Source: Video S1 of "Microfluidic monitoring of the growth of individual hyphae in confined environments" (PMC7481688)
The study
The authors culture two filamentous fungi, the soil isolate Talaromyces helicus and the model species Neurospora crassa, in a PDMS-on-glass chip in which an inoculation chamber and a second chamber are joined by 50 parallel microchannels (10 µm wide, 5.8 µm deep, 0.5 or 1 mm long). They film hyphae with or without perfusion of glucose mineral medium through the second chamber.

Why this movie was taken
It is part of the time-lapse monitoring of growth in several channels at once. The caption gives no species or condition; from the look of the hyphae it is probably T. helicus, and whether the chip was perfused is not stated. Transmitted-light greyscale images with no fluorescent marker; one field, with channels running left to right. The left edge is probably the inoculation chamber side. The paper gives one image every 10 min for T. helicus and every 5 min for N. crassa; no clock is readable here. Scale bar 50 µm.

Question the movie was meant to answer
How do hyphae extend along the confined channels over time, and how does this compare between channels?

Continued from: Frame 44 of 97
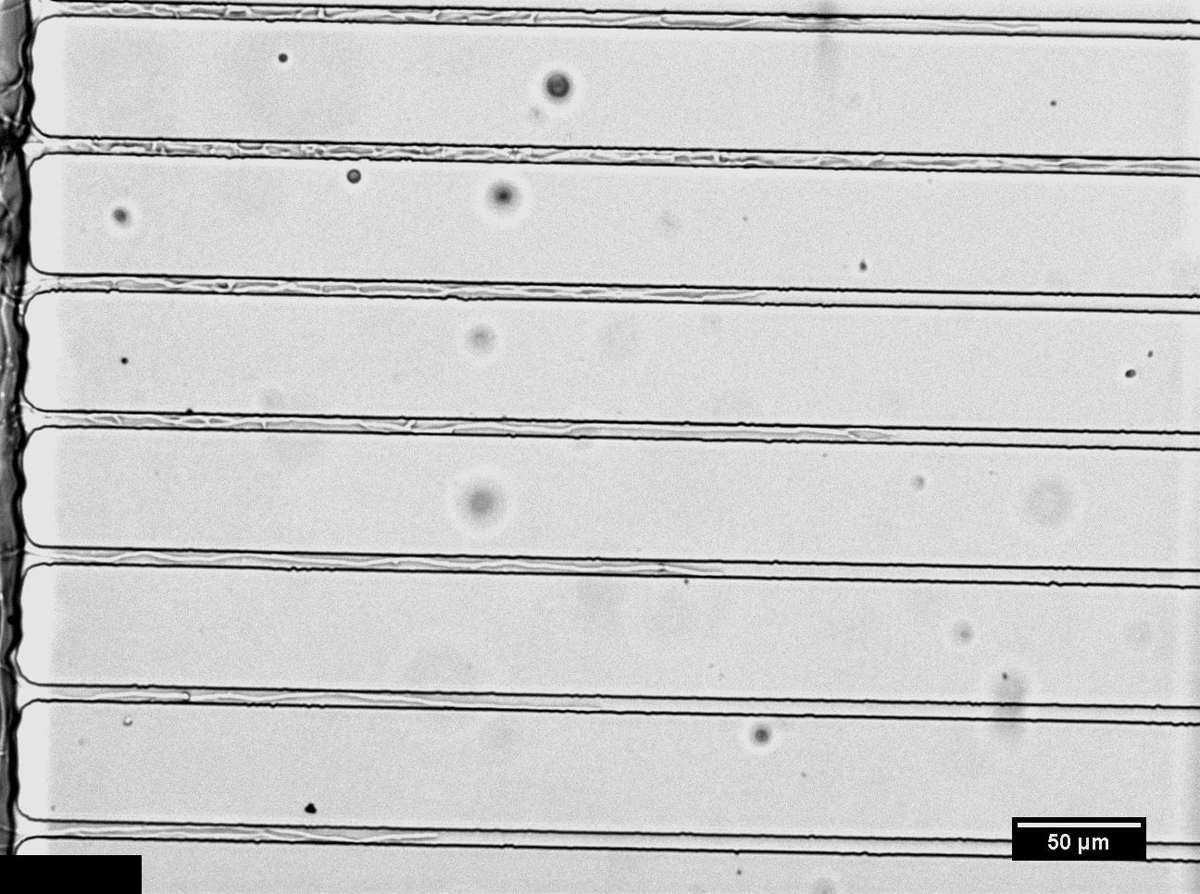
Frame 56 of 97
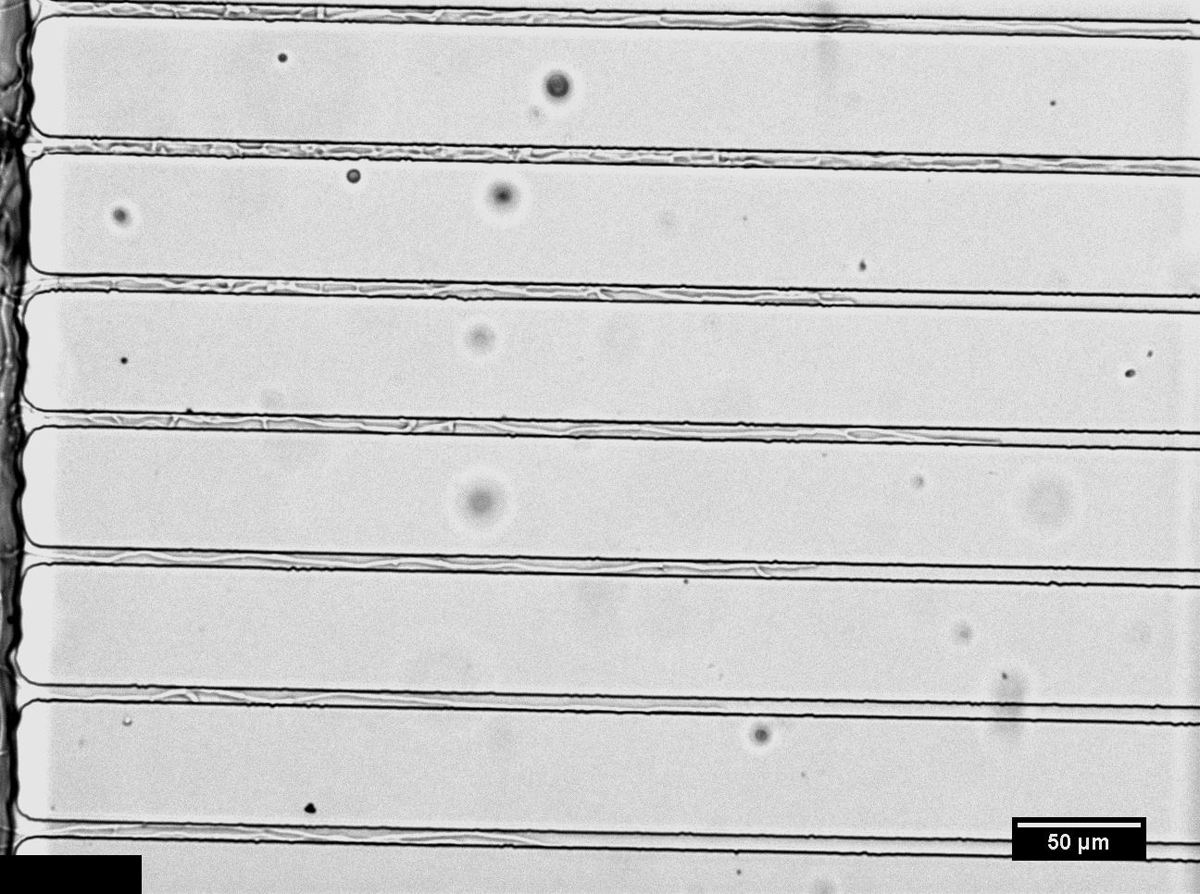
The hyphae are now branching behind their tips while forward growth continues, and in these narrow channels a branch displaces its own parent. In the sixth, the bud about 70 µm inside pushes across to one side wall while the parent hypha shifts to the other. In the third, a branch emerges about 235 µm inside and starts growing forward. In the fifth, a mark about 300 µm inside forms roughly 15 µm behind the apex and becomes a fork, probably a young branch; late on, a second bud appears about 170 µm inside. In the fourth, a blunt crosswise end about 175 µm inside then stays fixed, suggesting a septum or a stalled branch.

Walls again cost the tips briefly. The fifth apex halts for about two intervals against a side wall before sliding on, and the third slows at a wall and turns sharply, leaving a kink close behind its tip that should not be mistaken for a branch.

The third to fifth tips gain about 37 to 44 µm, the lowest about 45 and the sixth about 52, so branching carries no obvious cost to the leaders. The top hypha leaves the field after at least 65 µm, remaining fastest despite being longest.

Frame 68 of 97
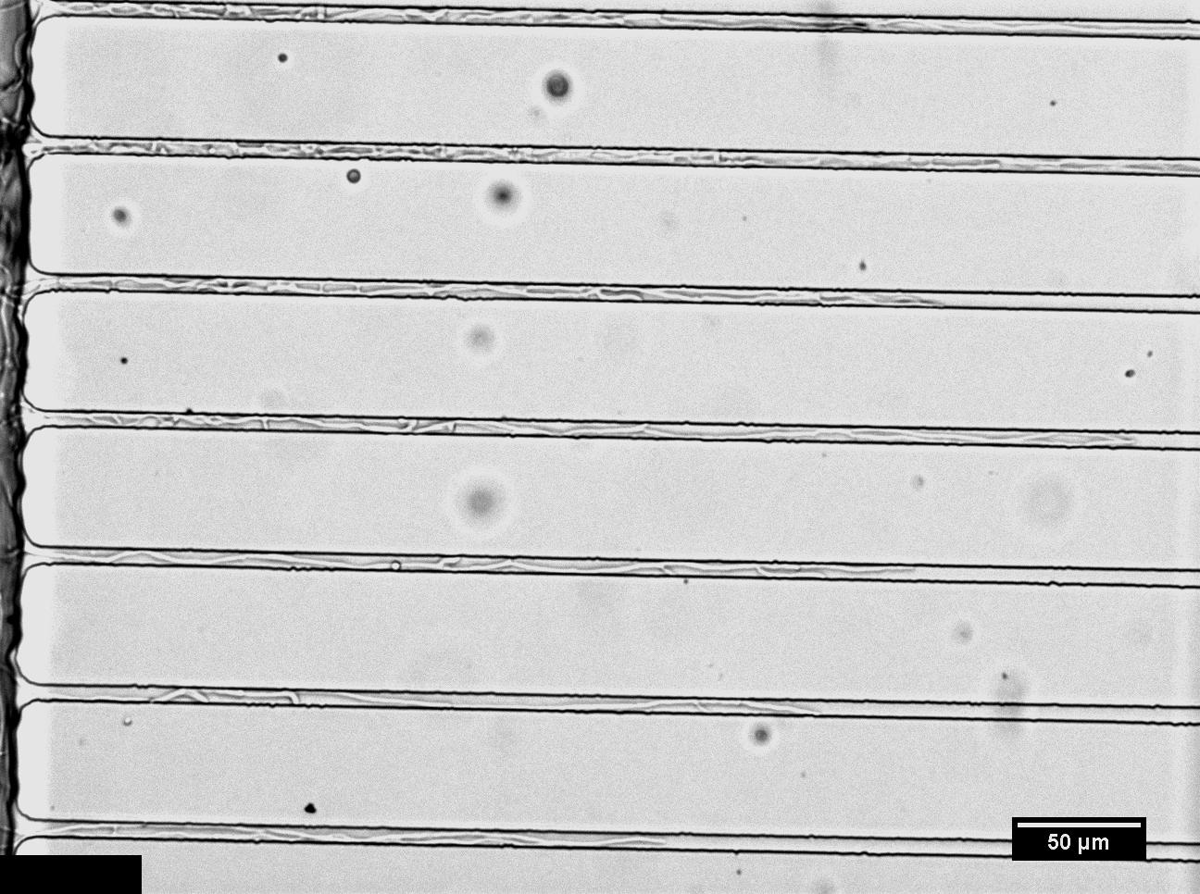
The hyphae keep extending while their branches grow out behind them, and the fourth has taken a second fast spell. Its apex gains about 54 µm, spread evenly over the interval, against roughly 45 to 49 µm in the lowest and 36 to 40 µm in the third, fifth and sixth. Although it has the deepest apex still in view, it is the fastest, so distance again does not set the pace; its secretory supply has probably risen.

The earlier marks can now be read as branches. The fork about 300 µm inside the fifth has sent a branch some 25 µm along the side wall behind the leader, and the one about 235 µm inside the third has extended forward more slowly. Both creep along the channel beside the parent hypha. In the sixth, a new fork appears about 20 µm behind the apex and stays fixed as the tip moves on, matching the short distance at which the fifth's marks formed. Yet the fifth tip is now about 60 µm past its last mark without a clear new one, so regular spacing is unproven.

Older regions are also active: an end bent across the sixth channel about 110 µm inside is probably a branch base, a rounded bud appears about 150 µm inside the fifth, and the one about 170 µm inside grows forward.

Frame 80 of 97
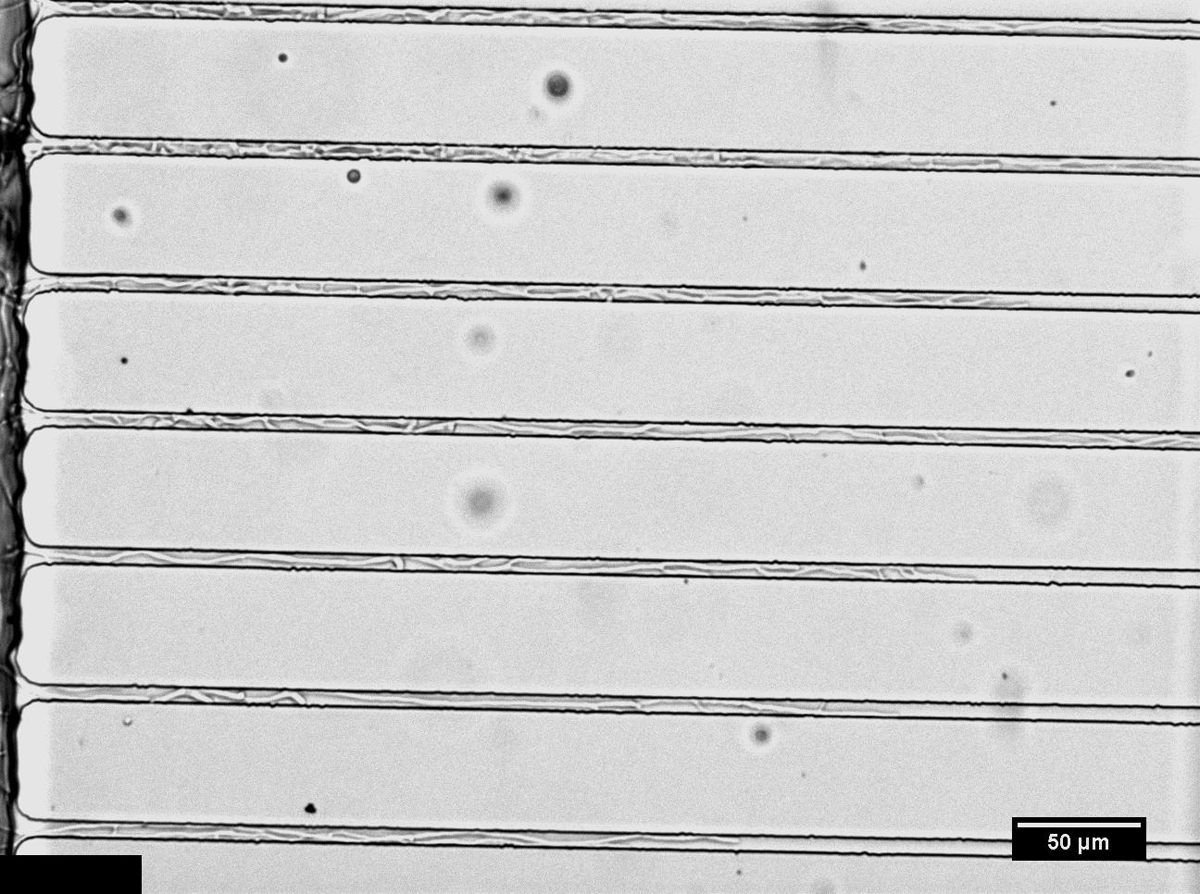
The colony is filling its channels with branches and new arrivals while its leading tips advance more slowly. The fifth apex gains about 25 µm over twelve intervals and the sixth and lowest about 30 to 32 µm, all less than before, while the third keeps its earlier pace at about 35 µm. The fourth leaves the field after at least 26 µm. Falling nutrients deep in the channels or secretory material diverted to new apices could slow the tips, but neither is tested here.

A second hypha has entered the sixth channel and extends at about 3 µm per interval, reaching about 40 µm inside. Growth near the entrance is therefore still possible at close to the earlier rate.

In the fifth, the rounded bud about 150 µm inside lengthens across to the opposite wall within about four intervals and presses its parent hypha to the other side. Two new forked marks form about 10 to 20 µm behind the leading tip and end about 30 to 40 µm behind it. New branch bases also appear in the sixth, one of them about 30 µm behind the apex, and the end bent across its older part is now a curved branch. New walls crowd the older part of the fourth, moving it toward the packed state of the second.

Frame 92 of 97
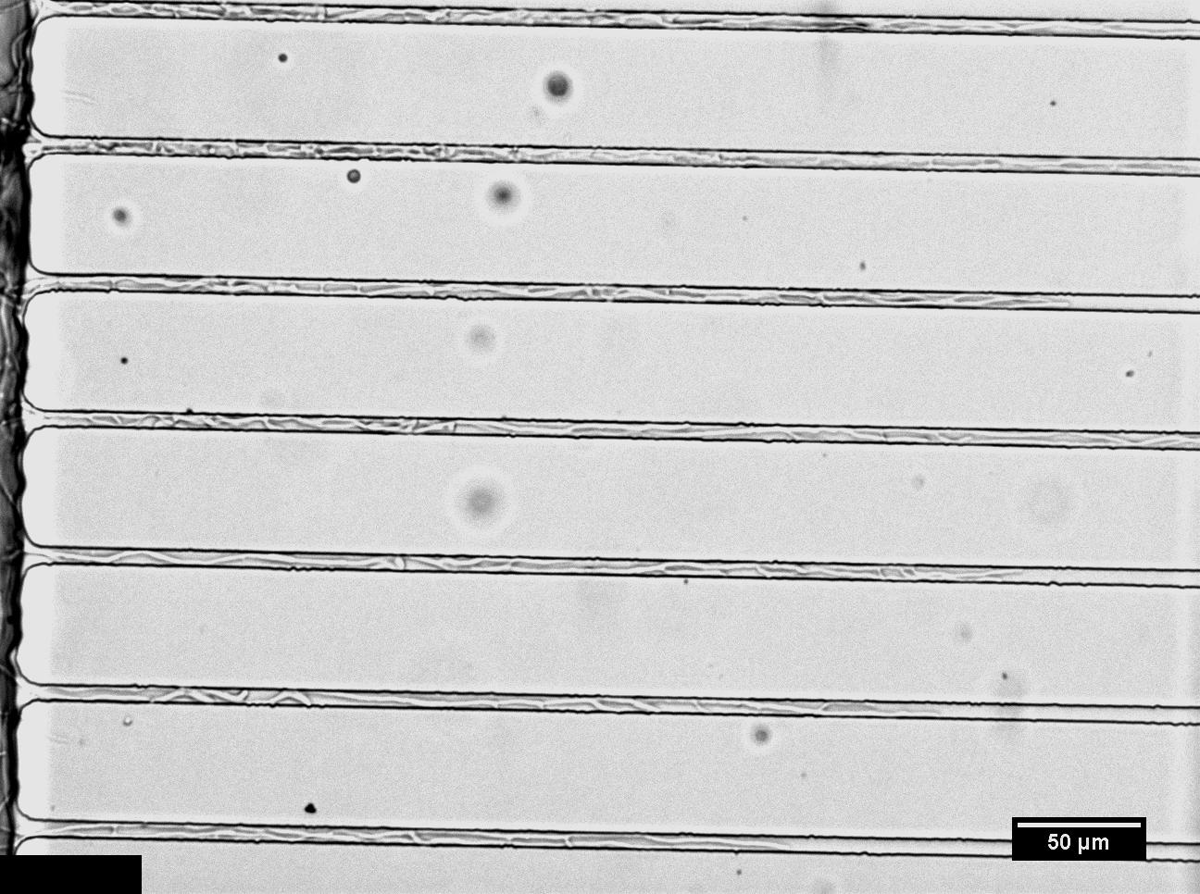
The leading hyphae have all slowed, and they have done so together. Over twelve intervals the apices in the third, fifth and sixth channels gain only about 17 to 20 µm and the lowest about 21 µm, near 1.5 to 1.8 µm per interval and less than half their early pace. They advance gradually, without an obvious stall. Because these tips lie at different depths, a shared cause such as falling nutrient supply or accumulating waste is possible, with growing branches competing for secretory material.

Yet the whole colony is not slowing. The second hypha in the sixth channel keeps about 3 µm per interval until it meets the older branches about 65 µm inside, well ahead of the leader's pace in that channel. Midway through, thin hyphae also appear outside the channels near the entrance and lengthen, probably wedging between PDMS and glass. Conditions deep in the channels, or the demands of the hyphae already there, therefore fit better than exhaustion of the entire mycelium.

The branch that began behind the sixth tip has grown about 20 µm, now close to the leader's own pace. Behind the third apex a following branch runs beside the leader, and in the fifth the branch about 150 µm inside has turned back toward the entrance.

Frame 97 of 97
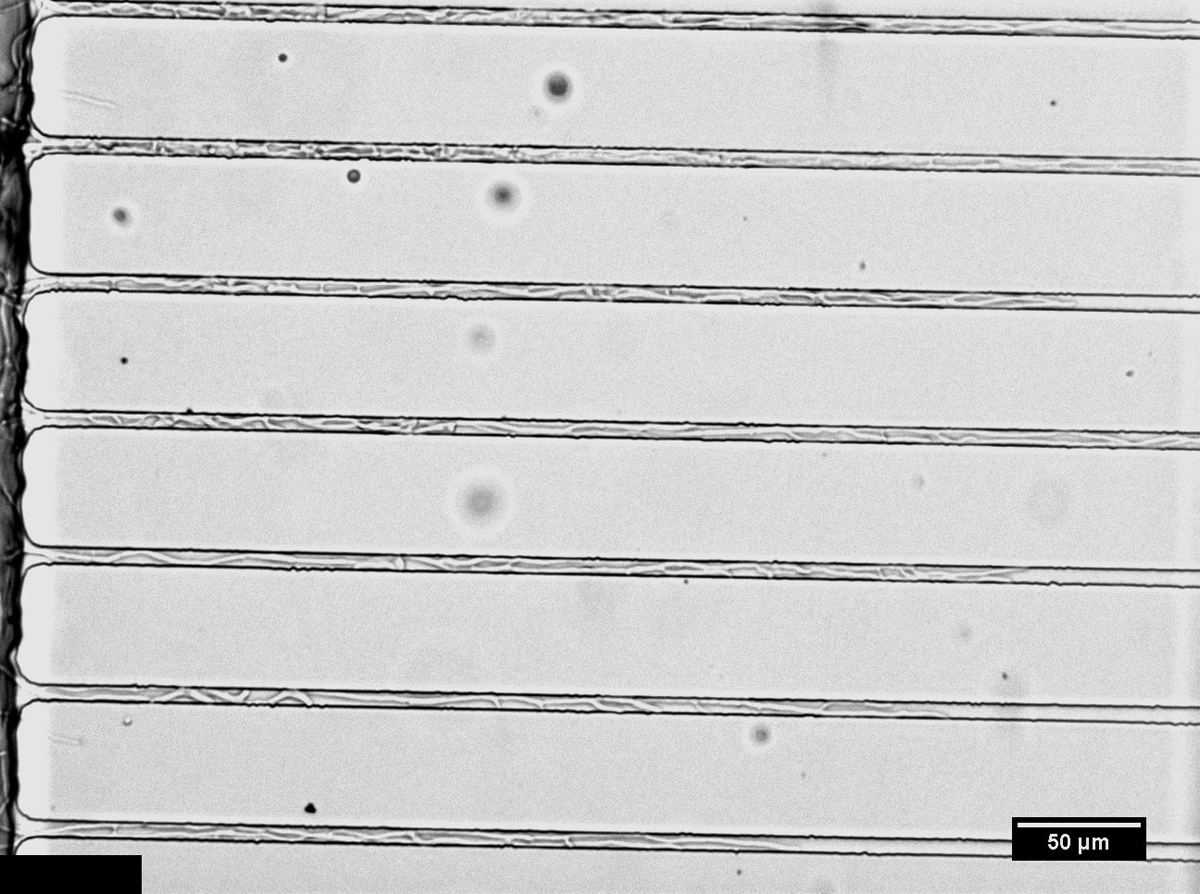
The leading tips have slowed further and are now close to stalling in every channel where they can still be followed. Over five intervals the apices in the third, fifth, sixth and lowest channels gain only about 2 to 4 µm each, well under 1 µm per interval, and the fifth barely exceeds measurement error. This decline is shared by hyphae at different depths.

Growth has not stopped among their branches. In the sixth, the branch behind the leader gains about 7 to 8 µm, roughly twice the leader's own advance, and in the fifth a branch growing back toward the entrance adds about 5 µm. Apical secretory material may be passing from leaders to branches, or the conditions at the deepest tips may be poorest; the movie cannot separate these.

Outside the channels near the entrance, the thin hypha beyond the top channel lengthens by about 8 to 9 µm and the one beyond the sixth by about 4 µm. They are probably wedging between PDMS and glass. The near-stall is therefore strongest at the leading apices, which points to local depletion, waste or competition from branches more than to a colony that has run out of resources.

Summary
Each hypha grows by tip extension: turgor probably drives forward a soft apex supplied with wall material from behind, while older wall stays rigid. Early on, bends behind the tips held their place as the apices advanced, fitting this. Times assume one image per 10 min, so the movie spans about 16 h.

At the start, five hyphae reached 65–225 µm into their channels, one had barely entered and the second channel was already packed. Leaders first gained about 4–6 µm per interval (0.4–0.6 µm/min). Tips meeting side walls at a shallow angle slid along them; some stalled for one or two intervals before turning or sliding on (top, frames 8–10; fifth, frames 52–54). By about 3 h the lowest hypha matched its neighbours. Later hyphae still threaded through the packed second channel in the first 7 h. Branches emerged behind the tips from about 5–7 h, crept along the channels and pushed their parent hyphae against the opposite wall. The top and fourth leaders left the field by about 9 and 12 h. From about 11–13 h the remaining leaders slowed, and by 16 h they had nearly stalled, while some branches and hyphae near the entrance kept growing.

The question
The movie answers this partly. It clearly shows sustained tip growth along every channel. The four leaders still in view at the end gained about 280–310 µm each, averaging about 3 µm per interval (frames 1 and 97). Their similar totals suggest that the uneven fronts owe much to entry time. Speed still varied: the fourth hypha ran fast in frames 15–20 and 56–68, and the top one in frames 32–44. Until the late slowdown, distance from the entrance did not set the pace.

The second channel's leading front is never seen, two leaders exit, and faint tips limit precision. Species, perfusion and the frame interval are unconfirmed, and there is no unconfined comparison, so confinement's effect is untested.

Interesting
1. Leading tips at different depths slowed together (frames 80–97), yet a second hypha entering the sixth channel kept about 3 µm per interval (frames 76–89), and a branch there outgrew its leader at the end. This points to depletion or waste deep in the channels, or competition from branches, rather than exhaustion of the whole colony. I am fairly sure of the slowdown, not its cause. Switching fresh medium on late, or measuring glucose along the channels, would test it.

2. Single hyphae had temporary fast spells while their neighbours did not (fourth, frames 15–20 and 56–68; top, frames 32–44). Supply to individual apices may fluctuate; in *Trichoderma reesei*, cells behind the apex raise the extension rate (PMC12069525). Walls also matter, since some tips paused at them. I am moderately sure, since the gains exceed measurement error. Imaging labelled vesicles or the Spitzenkörper alongside tip speed would test it.

3. Several branches began only about 10–30 µm behind an advancing apex, in the fifth (frames 40, 52 and 72) and sixth (frames 58 and 78). Branching may be tied to apex advance. Confidence is low to moderate: that several marks grew into branches is clear, but their spacing was irregular and some may be septa. Staining walls with calcofluor white and labelling nuclei would show whether they follow distance or nuclear division.

